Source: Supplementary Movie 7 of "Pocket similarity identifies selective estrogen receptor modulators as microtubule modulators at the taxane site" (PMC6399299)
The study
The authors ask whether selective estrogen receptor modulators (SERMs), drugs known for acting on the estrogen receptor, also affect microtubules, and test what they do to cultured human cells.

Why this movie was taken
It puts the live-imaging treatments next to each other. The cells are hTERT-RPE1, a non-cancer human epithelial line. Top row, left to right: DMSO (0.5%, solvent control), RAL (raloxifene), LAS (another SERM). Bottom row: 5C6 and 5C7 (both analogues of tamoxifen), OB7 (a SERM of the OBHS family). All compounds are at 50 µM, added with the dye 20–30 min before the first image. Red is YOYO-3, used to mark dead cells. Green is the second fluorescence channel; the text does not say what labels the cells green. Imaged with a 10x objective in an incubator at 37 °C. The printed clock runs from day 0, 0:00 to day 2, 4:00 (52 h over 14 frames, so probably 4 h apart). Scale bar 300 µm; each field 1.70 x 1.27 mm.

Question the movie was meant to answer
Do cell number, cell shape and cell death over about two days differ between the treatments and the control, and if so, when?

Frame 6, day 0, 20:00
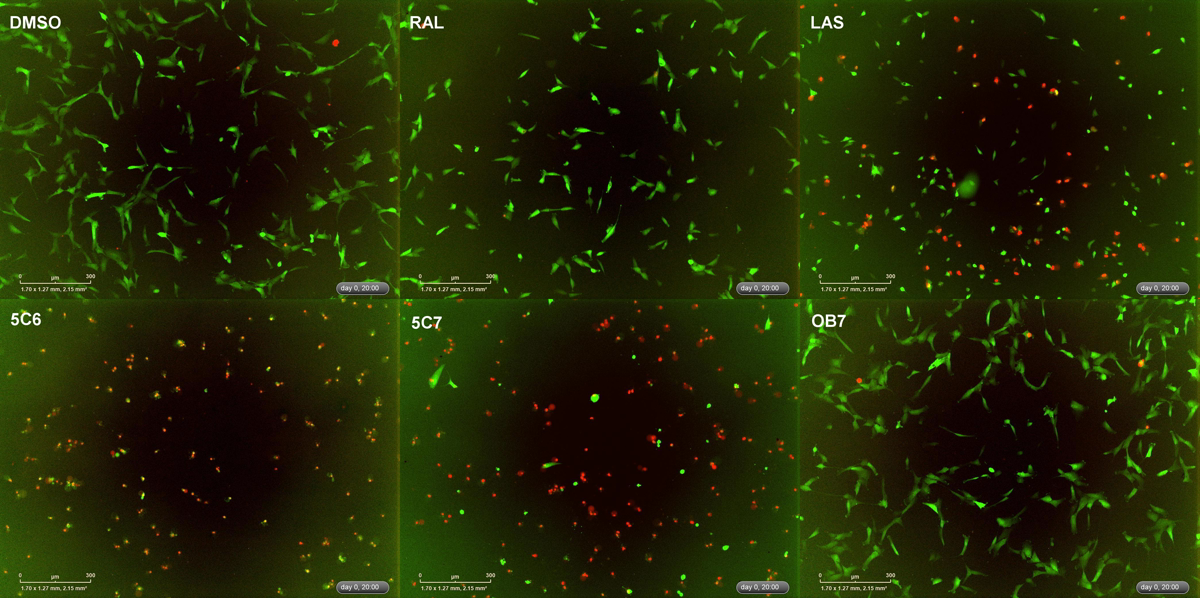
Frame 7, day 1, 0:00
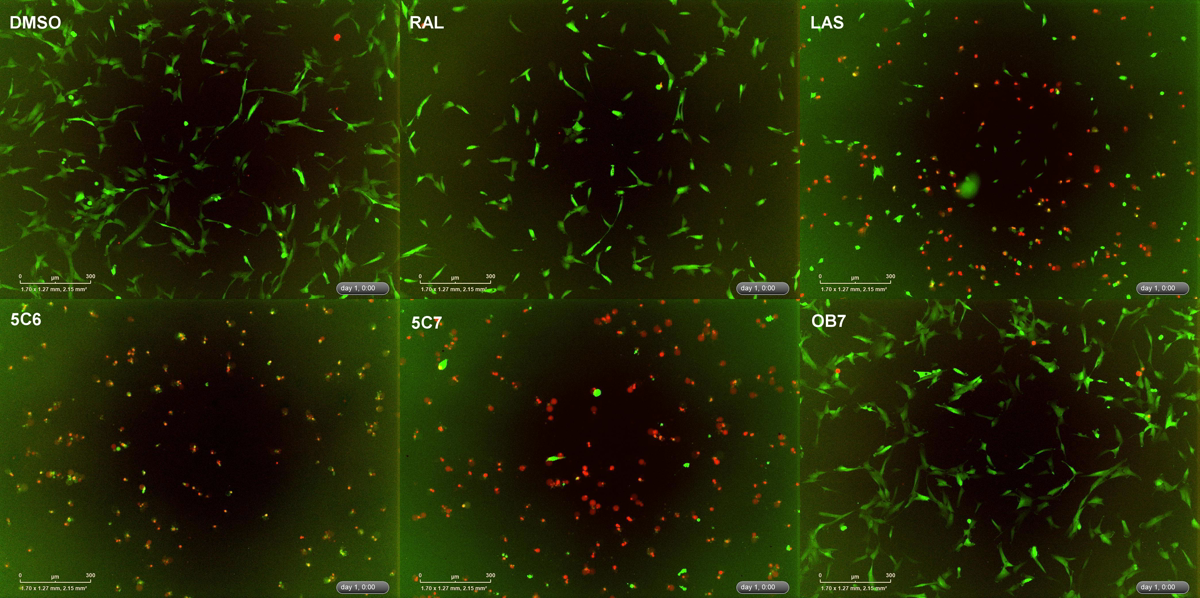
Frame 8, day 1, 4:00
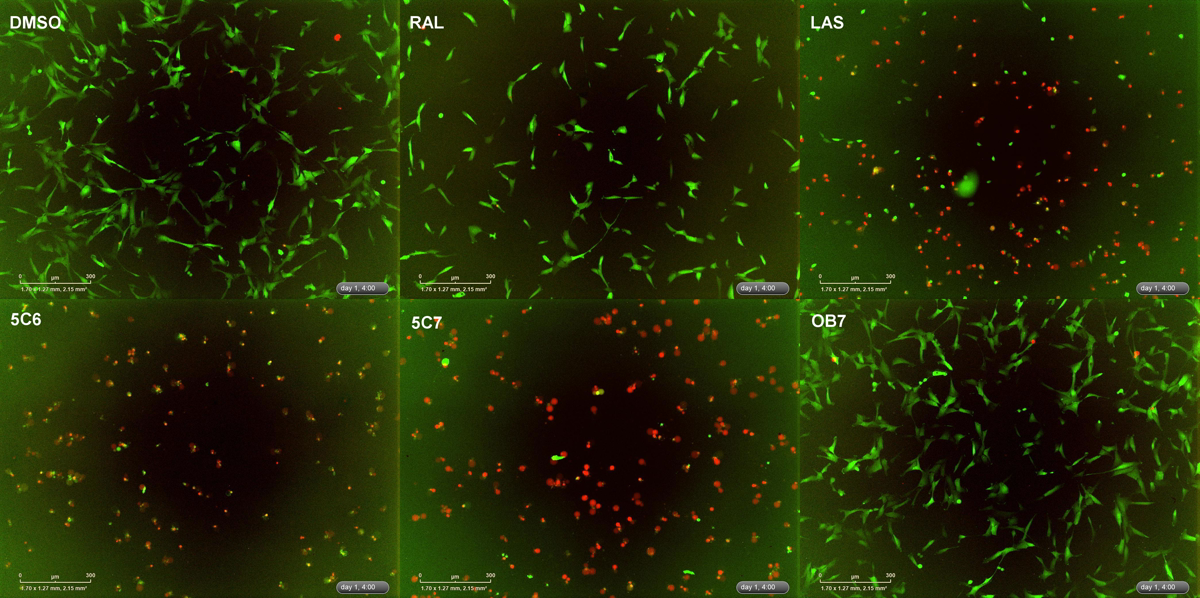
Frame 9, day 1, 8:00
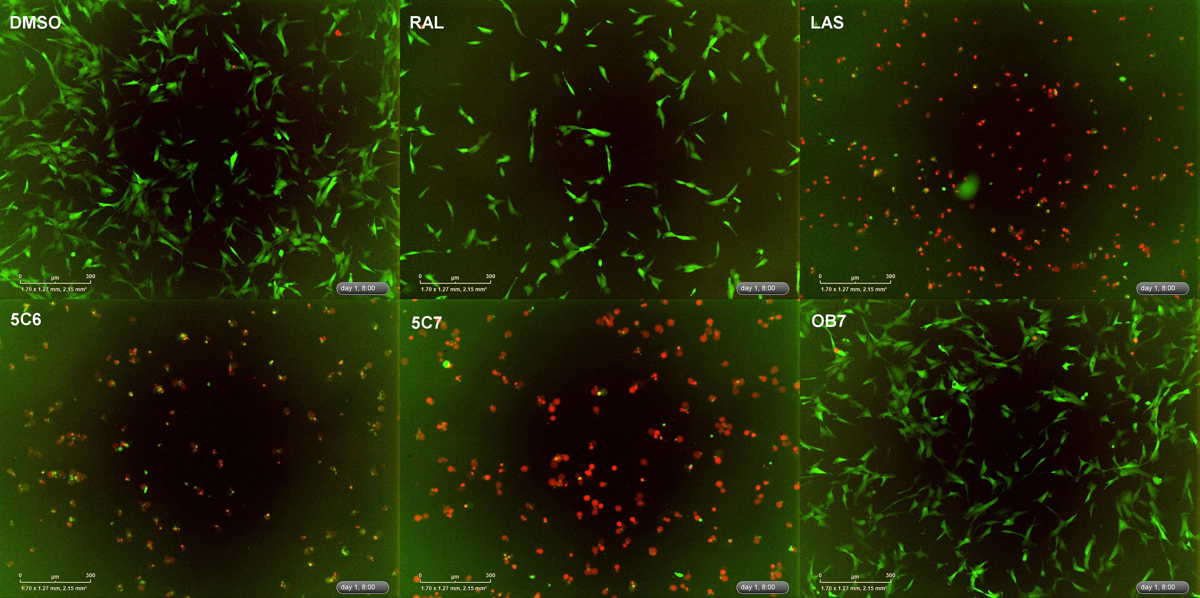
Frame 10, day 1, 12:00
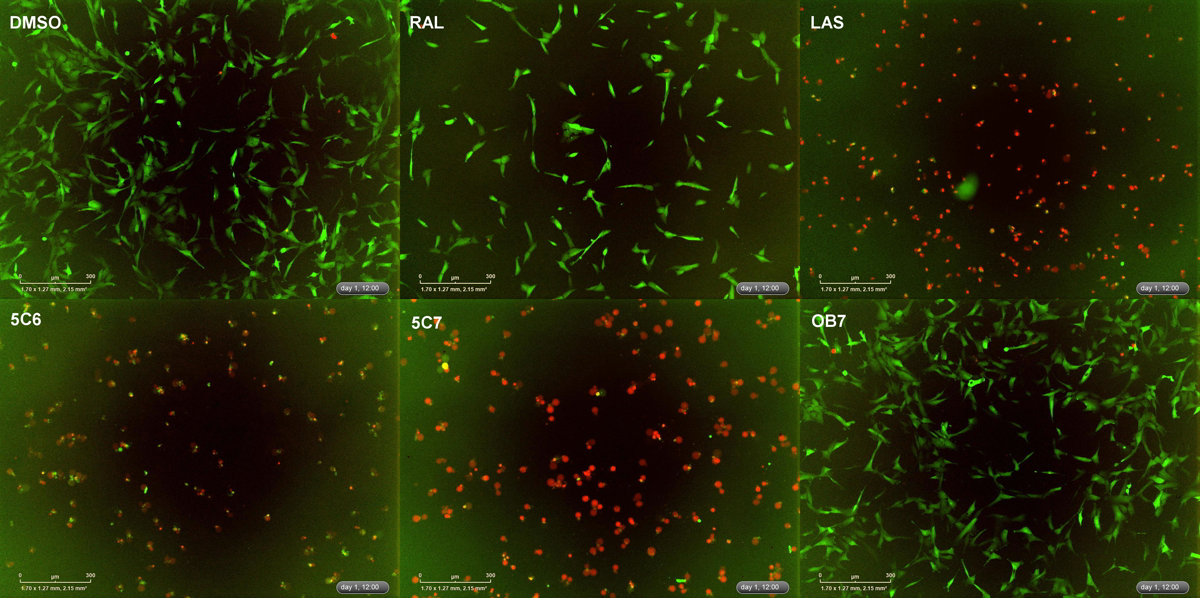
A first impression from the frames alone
5C7 corpses swell into large discs and gain YOYO-3 signal hours after membrane failure. Seen: most 5C7 cells are small, compact YOYO-3-positive bodies at 16-20 h. They enlarge across the whole field mainly between 24 and 32 h, stay as broad discs, then pale by 52 h. The earlier notes measured about 11 to 25 µm, with total signal rising about 2.5-fold. LAS corpses stay small, and 5C6 corpses broaden later and less, without gaining signal. Established: YOYO-type dyes brighten on binding nucleic acid, so loosened chromatin can offer more sites. Inference: a delayed step after death, such as nuclear decondensation or envelope rupture, is specific to 5C7. It looks fairly synchronous although the cells died over many hours, which hints at a shared trigger in the medium (for example released proteases, or a pH or drug change) rather than a timer started by each death.

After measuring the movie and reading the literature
Dead cells swell into bright balls hours later
Cells killed by the tamoxifen analogue 5C7 first shrink to small dye-filled bodies, then most of them (87 of 93 corpse clusters in one well) swell about a day into the experiment into smooth balls with roughly twice the DNA-dye signal, which corpses made by two other drugs seldom do.

What cannot be tested here comes first. There is one 5C7 well, no membrane or chromatin marker, and the plate was moved when swelling began. The cause is untested.

What is seen is solid. Cells killed by 5C7 bleb, take up YOYO-3 and shrink to compact bodies, then grow into one or more smooth round balls. Of corpse clusters dead by 16 h, 87 of 93 grow more than 1.5-fold in area from 20 to 40 h, against 28 of 120 in 5C6 and 3 of 29 in LAS. Among isolated corpses, free of merging, it is 53 of 67, 22 of 79 and 1 of 22. Growth is commonest at 20-24 h, earlier than the first reader said.

Dye signal rises too: 52 of 67 isolated 5C7 corpses gain more than 1.5-fold, median 1.93. Spots with no saturated pixel at 20 h gain 1.86-fold (n=15). But the gain is from a low point. Corpses dye-positive at 8 h begin as bright as the later ball, dim, then recover. New binding sites are therefore only one reading.

Focus is unlikely to explain it, since LAS corpses stay compact. The DMSO reference object excludes only large rescaling, because a third of it is saturated.

On timing, the first reader was partly right. Among 87 clusters dead by 16 h, swelling time does not depend on death time (slope 0.03, CI -0.20 to 0.28). Over all deaths the slope is 0.39 for clusters and 0.45 for spots, because cells dying at 20-24 h swell later. That is a mixture of shared clock and minimum delay, part of which the estimator imposes.

The shared clock has a plain rival. DMSO, 5C6, 5C7 and OB7 shift together between 16 and 24 h; RAL and LAS do not. Two DMSO controls also suggest two plates. The few LAS swellers look timer-like (slope 0.78, n=34). Plate handling may therefore have set the clock. It cannot explain 5C7 against 5C6, which share a plate, although these are single wells.

The best reading is late chromatin swelling in apoptotic remnants, which is inference. The paper's live-imaging figures show counts and confluence only. PMC4649531 already shows swelling with DNA release after apoptotic shrinkage. What remains new is the long delay and shared timing, in one well.

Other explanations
1. Plate disturbance at 16-24 h (movement, perhaps cooling or opening) as shared trigger. For: timing matches in both wells of that plate, and LAS on the unmoved plate is timer-like. Against: 5C7 and 5C6 share it yet differ, 87 of 93 against 28 of 120; later-dying 5C7 cells swell after it. Co-trigger 40%; sole cause 10%.
2. Agent released into the medium (protease, nuclease, pH or drug change). For: clock-like slope in 5C7. Against: 5C6 died sooner and does not swell sooner. Untested; 20%.
3. Timer from each death. Against in 5C7: slope 0.03-0.45. For: LAS swellers, and late 5C7 deaths. As sole cause in 5C7 10%.
4. Drug-specific state of the corpse explains differences between wells. 5C6 deaths span only about 4-8 h and its spots stay green; LAS nuclei look intact. Plausible, untested.
5. Focus, rescaling, saturation. Against: LAS compact and debris sharp, unsaturated spots still gain. The DMSO reference is partly saturated. 5% as full explanation.
6. Merging of neighbouring corpses. Inflates cluster counts; isolated 53 of 67 shows it is not the cause.

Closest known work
Nearest opened: PMC4649531 (passages). Starved HeLa cells shrink apoptotically, then plasma membranes abruptly swell and genomic DNA is released, seen with SYTOX Green. Same: condensed stage, then swelling with DNA-dye signal outside the shrunken body. Left as new: swelling about 8-20 h after dye entry, dye signal roughly doubling from its low point, and timing shared across cells of different death times, in one 5C7 well.
PMC6138659 (opened, passages): chromatin swelling drives neutrophil trap release; same physical idea, but an active neutrophil death.
PMC12697764 (opened) and PMC3599614 (opened): secondary necrosis and dead-cell dyes; late corpse swelling not found in passages read.
PMC3219388 (abstract only): plasma protease FSAP releases nucleosomes from late apoptotic cells; a lead for a medium trigger.
PMC5216131 (abstract only): caspase-3 cleavage of DFNA5 drives secondary necrosis.

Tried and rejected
Saturation as source of the gain: rejected (unsaturated x1.86, n=15). Cluster merging: rejected as cause (isolated 53 of 67), though it raises 79% to 94%. Defocus: unlikely. Rescaling: large change rejected, but the DMSO reference is a third saturated. Pure timer in 5C7: rejected. Pure clock: not rejected for deaths by 16 h, rejected over all deaths, with estimator bias in that direction. 5C6 timing is uninformative (slope -0.11, CI -0.88 to 0.88, n=47; deaths nearly all at 4-8 h). 5C7 deaths at 20 h or later are uninformative (slope 0.67, CI 0.00-1.41, n=17). Specificity to 5C7 alone: weakened. Seven never-saturated clusters in a check were too dim and few, replaced by a check. A check failed and a check gave no output; replaced by a check. RAL and OB7 corpses not measured. Ten literature searches found no match for the delayed, shared-clock form.

